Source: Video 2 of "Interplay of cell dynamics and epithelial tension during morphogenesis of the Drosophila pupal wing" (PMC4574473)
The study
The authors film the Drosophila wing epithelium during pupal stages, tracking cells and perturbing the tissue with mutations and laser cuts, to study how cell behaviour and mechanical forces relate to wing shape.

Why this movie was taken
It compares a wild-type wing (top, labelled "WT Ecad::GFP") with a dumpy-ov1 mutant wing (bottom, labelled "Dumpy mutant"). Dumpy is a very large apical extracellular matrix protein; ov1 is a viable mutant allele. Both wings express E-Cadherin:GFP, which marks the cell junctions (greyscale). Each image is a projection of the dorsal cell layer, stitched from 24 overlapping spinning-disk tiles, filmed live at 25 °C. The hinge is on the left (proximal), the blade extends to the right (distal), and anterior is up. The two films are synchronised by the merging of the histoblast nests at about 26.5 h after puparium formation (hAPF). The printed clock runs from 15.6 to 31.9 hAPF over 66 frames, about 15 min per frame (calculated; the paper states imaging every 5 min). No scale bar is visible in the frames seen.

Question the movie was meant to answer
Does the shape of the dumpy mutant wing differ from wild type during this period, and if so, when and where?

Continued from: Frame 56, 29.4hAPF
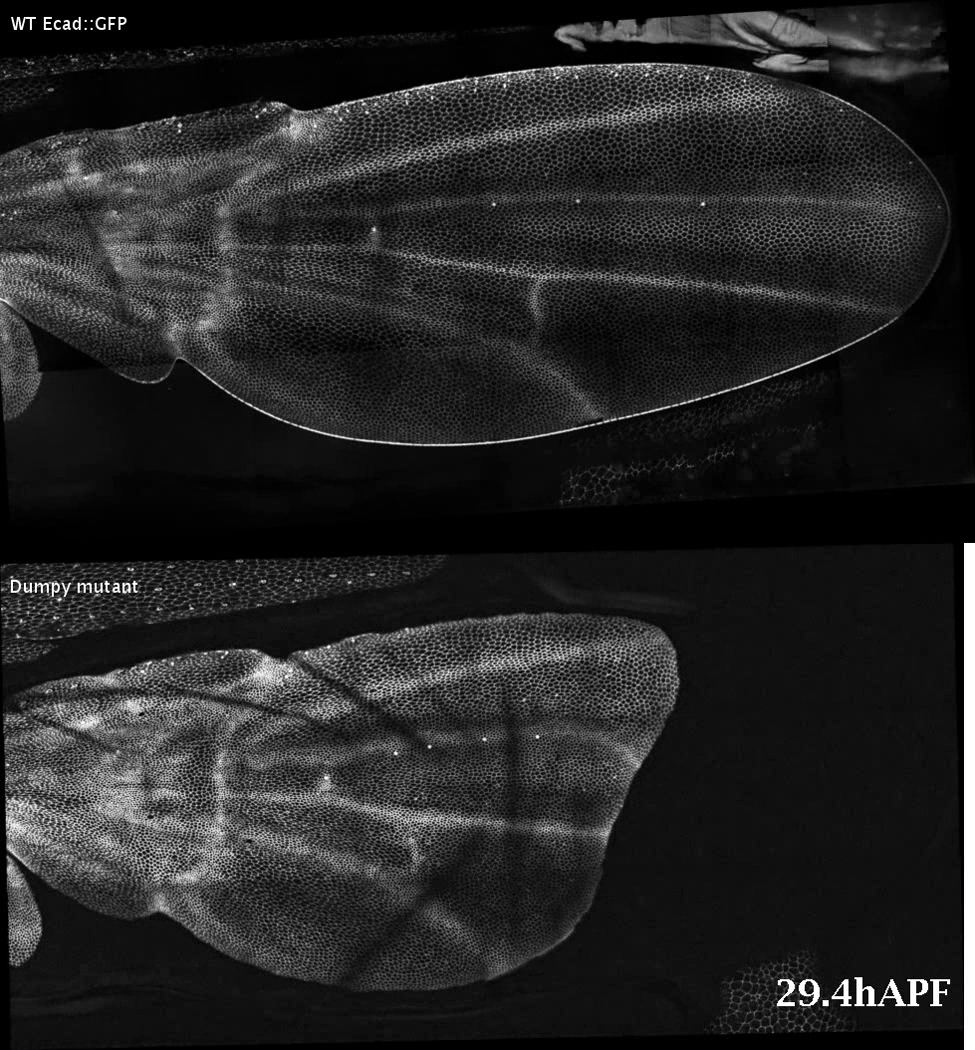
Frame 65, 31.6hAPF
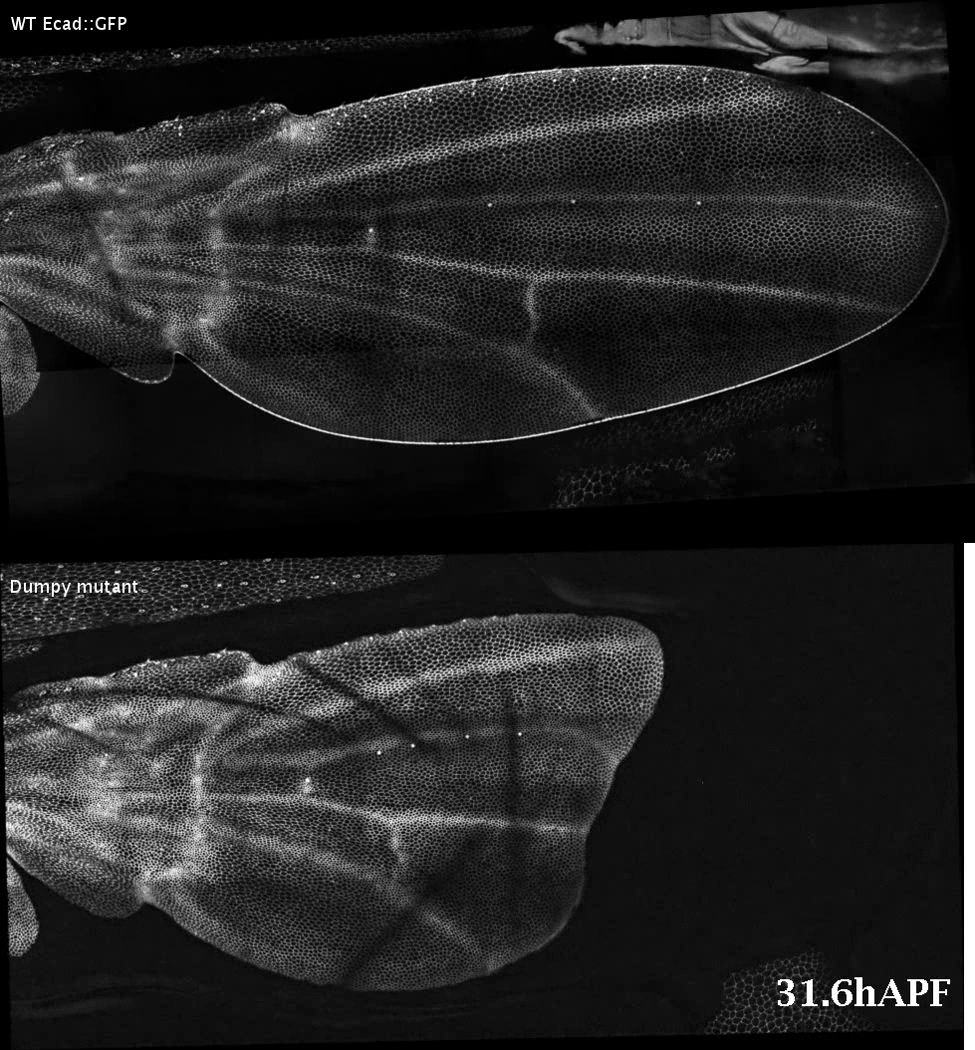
The wild-type wing is approaching mechanical equilibrium, while the mutant hinge keeps reeling in its poorly held blade. In wild type, the third-vein sensory organs shift proximally only slightly and keep their spacing, and the tip hardly moves. The hinge-blade border still draws away from the anterior crossvein organ, lengthening that proximal stretch by about 3%, but more slowly than before.

The mutant organ row travels about four times as far, with nearly unchanged spacing, and its border still moves more than twice as far as wild type's. Yet hinge shortening and border movement are slowing in both wings, so a fading pull is probably part of why wild type stalls, with force balance against its anchored margin adding to it. A developmental delay in the mutant remains possible. The mutant border moves slightly further than the organ row, so the proximal blade lengthens by roughly 2%: residual anchorage or drag on the sheet probably still resists.

The mutant margin recedes most around the third and fourth veins and less at the anterior corner and posterior lobe, so its edge becomes shallowly indented, consistent with uneven hold. From other work, such an indentation between these two veins is typical of oblique dumpy alleles [PMC8520396]. Veins and crossveins persist in both wings, so the mutant ends short and blunt but still patterned.

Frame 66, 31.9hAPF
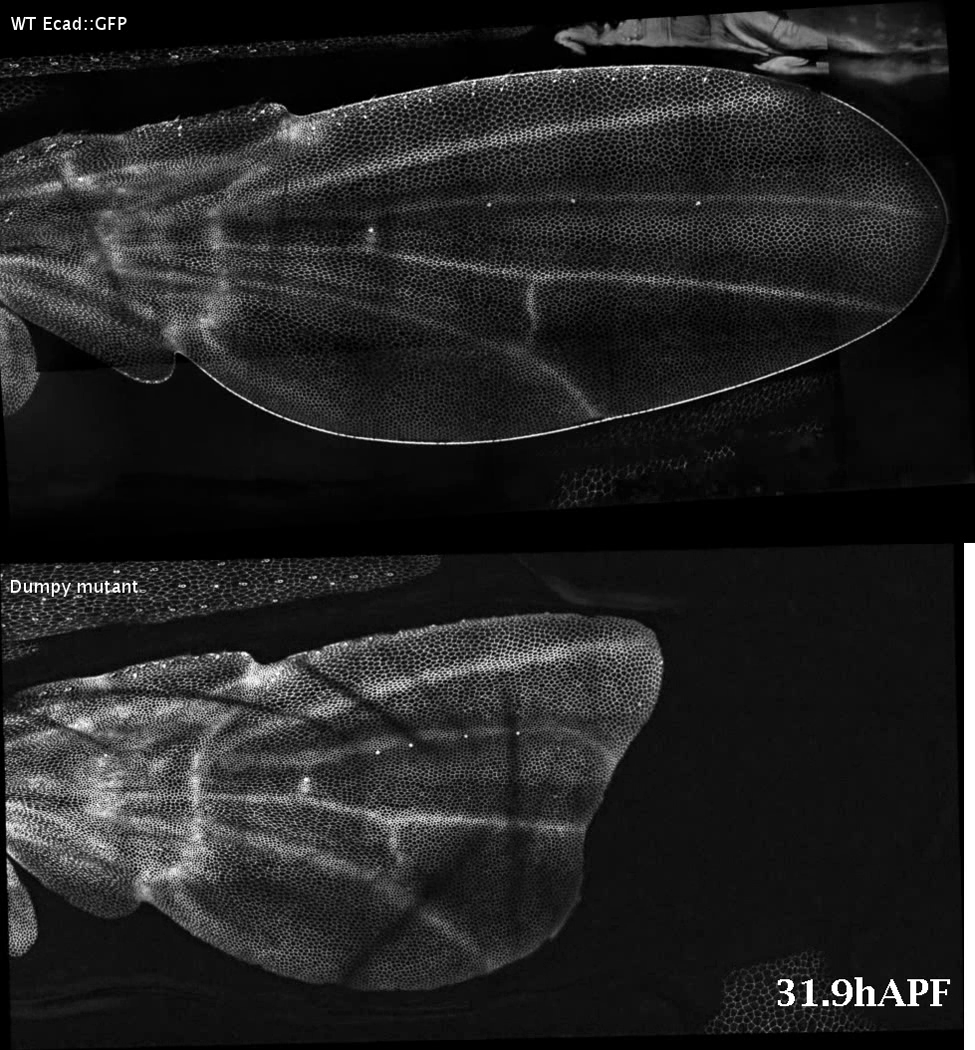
Almost nothing changes in these last 15 minutes, and the little that does fits the established pattern. The mutant hinge-blade border and sensory organs creep toward the hinge by about as little as can be detected, with their spacing kept, while the wild-type organs and tip are essentially still. The anchored blade therefore stays close to force balance, and the mutant is probably still being towed slowly.

The final shapes answer the question. If both wings are shown at the same scale, the mutant blade is roughly 55 to 65% of wild-type length, depending on where along its oblique margin it is measured, yet nearly as wide. The defect is thus mainly proximal-distal, arising at the distal margin from about 17 h onward. Hinge contraction, veins and crossveins persist, which supports Dumpy acting chiefly in the apical matrix that holds the margin. Matrix attachment and tension were not measured here, so that mechanism remains an inference.

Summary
The E-Cadherin-linked wing epithelium behaves as a sheet pulled from its hinge, and its final shape depends on how firmly its distal margin is held. At 15.6 hAPF both blades are long and rounded. As the hinge contracts, sensory organs in both genotypes move proximally by 17.9 h, and cells in both blades stretch along the proximal-distal axis. The wild-type margin barely moves, so the blade lengthens by about a third: its third-vein organ row spreads by nearly half by the end, and the whole blade narrows. In the same study's tracking, cell stretching leads at first, and neighbour exchange takes over from about 21–22 h. Distal stretching fades after about 27 h and slow proximal lengthening continues, probably as the hinge's pull declines and forces balance.

The mutant margin slides proximally from about 17 h. Its blade lengthens very slightly until about 17.9 h, shortens by about 17% between then and 24.9 h while its cells lose their stretch, and is then towed at nearly constant length, still creeping at 31.9 h. Veins and crossveins nevertheless form in both wings. From other work, Dumpy tethers the wing to the cuticle and its loss lowers proximal-distal tension [PMC7617321]. Weakened Dumpy-dependent anchorage explains these movements well, but neither matrix nor force was observed here.

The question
Yes, the movie answers this clearly for these two wings. They begin similar (15.6 h), diverge at the distal margin from about 17 h, and differ plainly by 19.6 h. The gap grows through 24.9 and 29.4 h. At 31.9 h, assuming equal scale, the mutant blade is roughly 55–65% of wild-type length but about equally wide, with an oblique, indented distal edge. It is also shorter than it began, by about 17% along its middle. The hinge narrows and contracts in both, so the main difference is in the blade. The mechanism is answered only partly by this movie, since loss of anchorage is inferred from motion and one wing per genotype cannot show variability. A companion movie strengthens it: a wild-type wing whose distal matrix was cut also recoils into a short, blunt, well-veined blade.

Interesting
1. The mutant blade is shorter but not wider, so it has lost projected area compared with wild type. Its cells may be apically smaller and taller, or fewer, or the sheet may curve out of the projection. Reduced cell number is reported for adult oblique wings [PMC8520396], but may not explain a loss this fast. The area difference is fairly certain, its cause is not. Segmentation, cell counts and cross-sections would decide.

2. The mutant's anterior corner retreats less than the margin at the third and fourth veins, and by 29.4 h the third vein bends posteriorly near its end. Residual anchorage may be patchy, shearing the tissue. Tagged Dumpy in a companion image stack lines the anterior, distal and posterior margins, so a patchy remnant is plausible. The shape is clear, the cause is moderately likely. Imaging Dumpy in the mutant, cutting the corner's attachment by laser and filming more wings would test it.

3. Enlarged rounded cells, probably mitotic, persist longer in the mutant, visibly at 24.9 h. The mutant's turn of neighbour exchange toward lengthening (in the study's tracking) and its vein stripes (in this movie) are also late, so this wing may simply develop 1.5–2 h behind the matched clock. Low tension seems less likely to be the cause: in the distally cut wild type, released by 20 h, rounded cells are already sparse by about 23 h. My confidence is moderate. A mitotic marker and several mutant wings staged independently would separate these.

